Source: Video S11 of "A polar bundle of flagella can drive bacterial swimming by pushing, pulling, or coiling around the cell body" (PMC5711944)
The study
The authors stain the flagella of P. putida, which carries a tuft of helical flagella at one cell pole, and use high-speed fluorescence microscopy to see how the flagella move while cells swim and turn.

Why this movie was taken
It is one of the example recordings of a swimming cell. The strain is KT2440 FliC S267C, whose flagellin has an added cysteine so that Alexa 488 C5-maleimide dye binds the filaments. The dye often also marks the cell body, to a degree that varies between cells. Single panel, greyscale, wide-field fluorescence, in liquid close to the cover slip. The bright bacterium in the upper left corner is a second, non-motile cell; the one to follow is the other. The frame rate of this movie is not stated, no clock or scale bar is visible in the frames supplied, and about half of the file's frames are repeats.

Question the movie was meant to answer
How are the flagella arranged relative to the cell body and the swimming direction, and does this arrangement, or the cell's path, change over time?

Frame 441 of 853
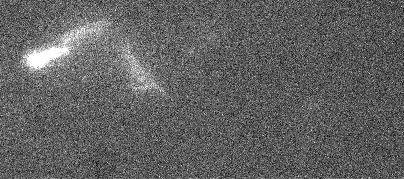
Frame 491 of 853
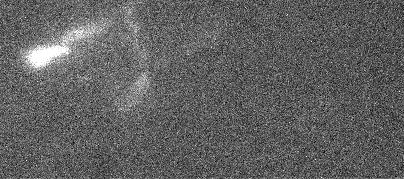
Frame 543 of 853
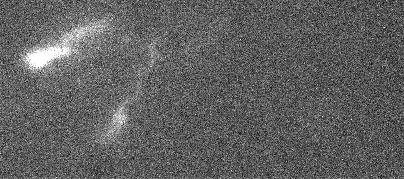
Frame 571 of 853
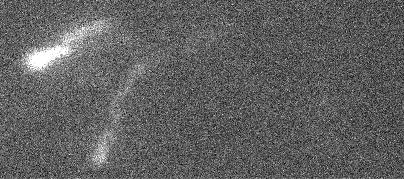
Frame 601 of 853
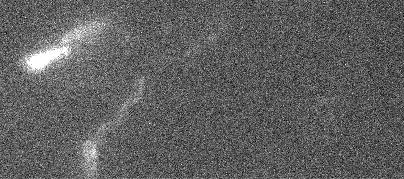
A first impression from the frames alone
The wrapped tuft comes off as a loop: it lifts from the mid-body while still meeting the rod near both poles, then releases at the free pole. My notes record a dark gap opening beside the mid-body at about frame 467, a closed loop around 469, then release at the free pole. By 487-491 a thin bundle extends from the flagellated pole. Simple unscrewing from the tip would free the distal end first. A mid-body loop suggests that slack or reversed twist builds up near the motor while the distal filaments are held by drag or friction. This is the clearest evidence in the movie for earlier wrapping, and it may show how unwrapping works mechanically.

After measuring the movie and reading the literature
Wrapped flagella lift off as a loop
When this one bacterium unwraps its flagella to reverse, the bundle bulges off the body as a closed loop and about one exposure later lets go at the far end, which the paper itself describes and shows in its Figure 4 from this same movie.

What cannot be tested comes first. This movie shows one unwrapping event in one free cell, in a single focal plane, about every 5 ms (inferred from Figure 4 panels). Motor direction, twist and whatever holds the distal filaments were not measured, and contact at the free pole at frame 469 could be overlap in projection.

Pseudomonas putida can swim with its polar tuft coiled around its own body, then unwrap it and leave as a pusher. The first reader saw the tuft lift off as a loop before letting go. The loop is real. By eye there is a bulge at 465, a gap at 467, a complete ring at 469 and an arm free at the non-flagellated pole at 471. The ring at 469 encloses 311 px, against at most 8 px in 74 wrapped-stage exposures, and the valley across the body is deeper than in any of them at 467, 469 and 471. The earlier steps are weaker: 465 is within or barely above the wrapped range, and 467 is not a closed ring. Release comes by 471, earlier than the reader's range suggests.

Repetition is limited. In the stuck cell of S12 a ring appears in frames 26-28 (up to 125 px, against 11 px while wrapped), at the hook pole with distal bundle still on the body. In S13 a loop is visible by eye, but the ring test does not find it there and gives false rings of up to 60 px in wrapped frames. S12 and S13 may show the same cell. Steady wrapped swimming in S4 gave no ring in 200 frames, and pull-to-wrapped in S10 only small curls.

The best explanation is the authors' own: motors switch to counterclockwise, the proximal bundle is pushed out, and 'close to the hook a loop opens and grows between the cell body and the bundle'. Figure 4 comes from this movie and its 52.5 ms panel is the ring of 469; Supplementary Fig. S3 shows the stuck-cell version. Reversal in this cell is inferred.

One measurement sits awkwardly with 'close to the hook': at 469 the extra width is at mid-body and towards the free pole (z 5.3 and 5.6), not on the hook side (-1.2 and 0.8). One exposure of one cell cannot separate a different mechanism from helix phase or a missed earlier stage. The nearest other paper opened, an elastic-flagellum model, treats the same change and stresses a motor pause. The observation is sound, narrow, and already in the source paper.

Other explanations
1. Two filaments of the tuft overlapping in projection: about 8%. For: the bundle has several filaments, no depth. Against: the arm continues from the hook pole to the trailing bundle by eye; S12 shows one continuous curve. Needed and not available: depth-resolved imaging.
2. Distal end already free and only appearing to touch the free pole at 469: about 30% for the exact contact, compatible with a proximal loop. Rests on one exposure. Tail signal beyond the free pole is low at 465-469 (16.3, 13.9, 14.5; wrapped mean 22.1, SD 4.0) but also at 453-455 (14.7, 16.5), so it does not decide.
3. Noise or the rotating wrapped helix: under 2% for 469 (311 px versus at most 8 in 74 exposures). For 465 and 467 separately it is not excluded by every measure. S13 shows that a wrapped bundle can enclose up to 60 px in another cell.
4. Unscrewing from the tip: about 5%. Against: wide ring while the distal bundle is at the body, S12. Not excluded outright because rival 2 remains.

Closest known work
PMC5711944 (source; opened): nearest; same event, same movie, same account. What is left is only frame-level measurement and the mid-body emphasis in one cell.
PMC9021275 (opened passages): elastic-flagellum model of pull-wrap-pause-push; without a pause, sudden reversal interrupts unwrapping and gives overwhirling. No loop found in the passages read.
PMC7332011 (opened passages): Campylobacter jejuni filament unfurls at reversal; no loop found in the passages read.
PMC6158295 (opened passages): Helicobacter suis extended/wrapped changes, mainly wrapping.
PMC12820085 (opened passages): Caballeronia wraps and unwraps with motor reversal in narrow passages.
PMC9765564 (opened passages): P. putida stators and wrapped mode; no unwrapping geometry in the passages read.

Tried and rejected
Tip retraction before release: low tail signal at 465-469 but also at 453-455. Onset at 465: not above wrapped range in valley depth, only marginal in ring test. Closed ring at 467: fails the ring test. S13 as measured repeat: ring test fails and its wrapped frames give false rings to 60 px. Body-axis fits at 473-475 follow the arm and were not used. Not run because the data do not allow it: depth, motor direction, force on the distal end, even-numbered file frames.

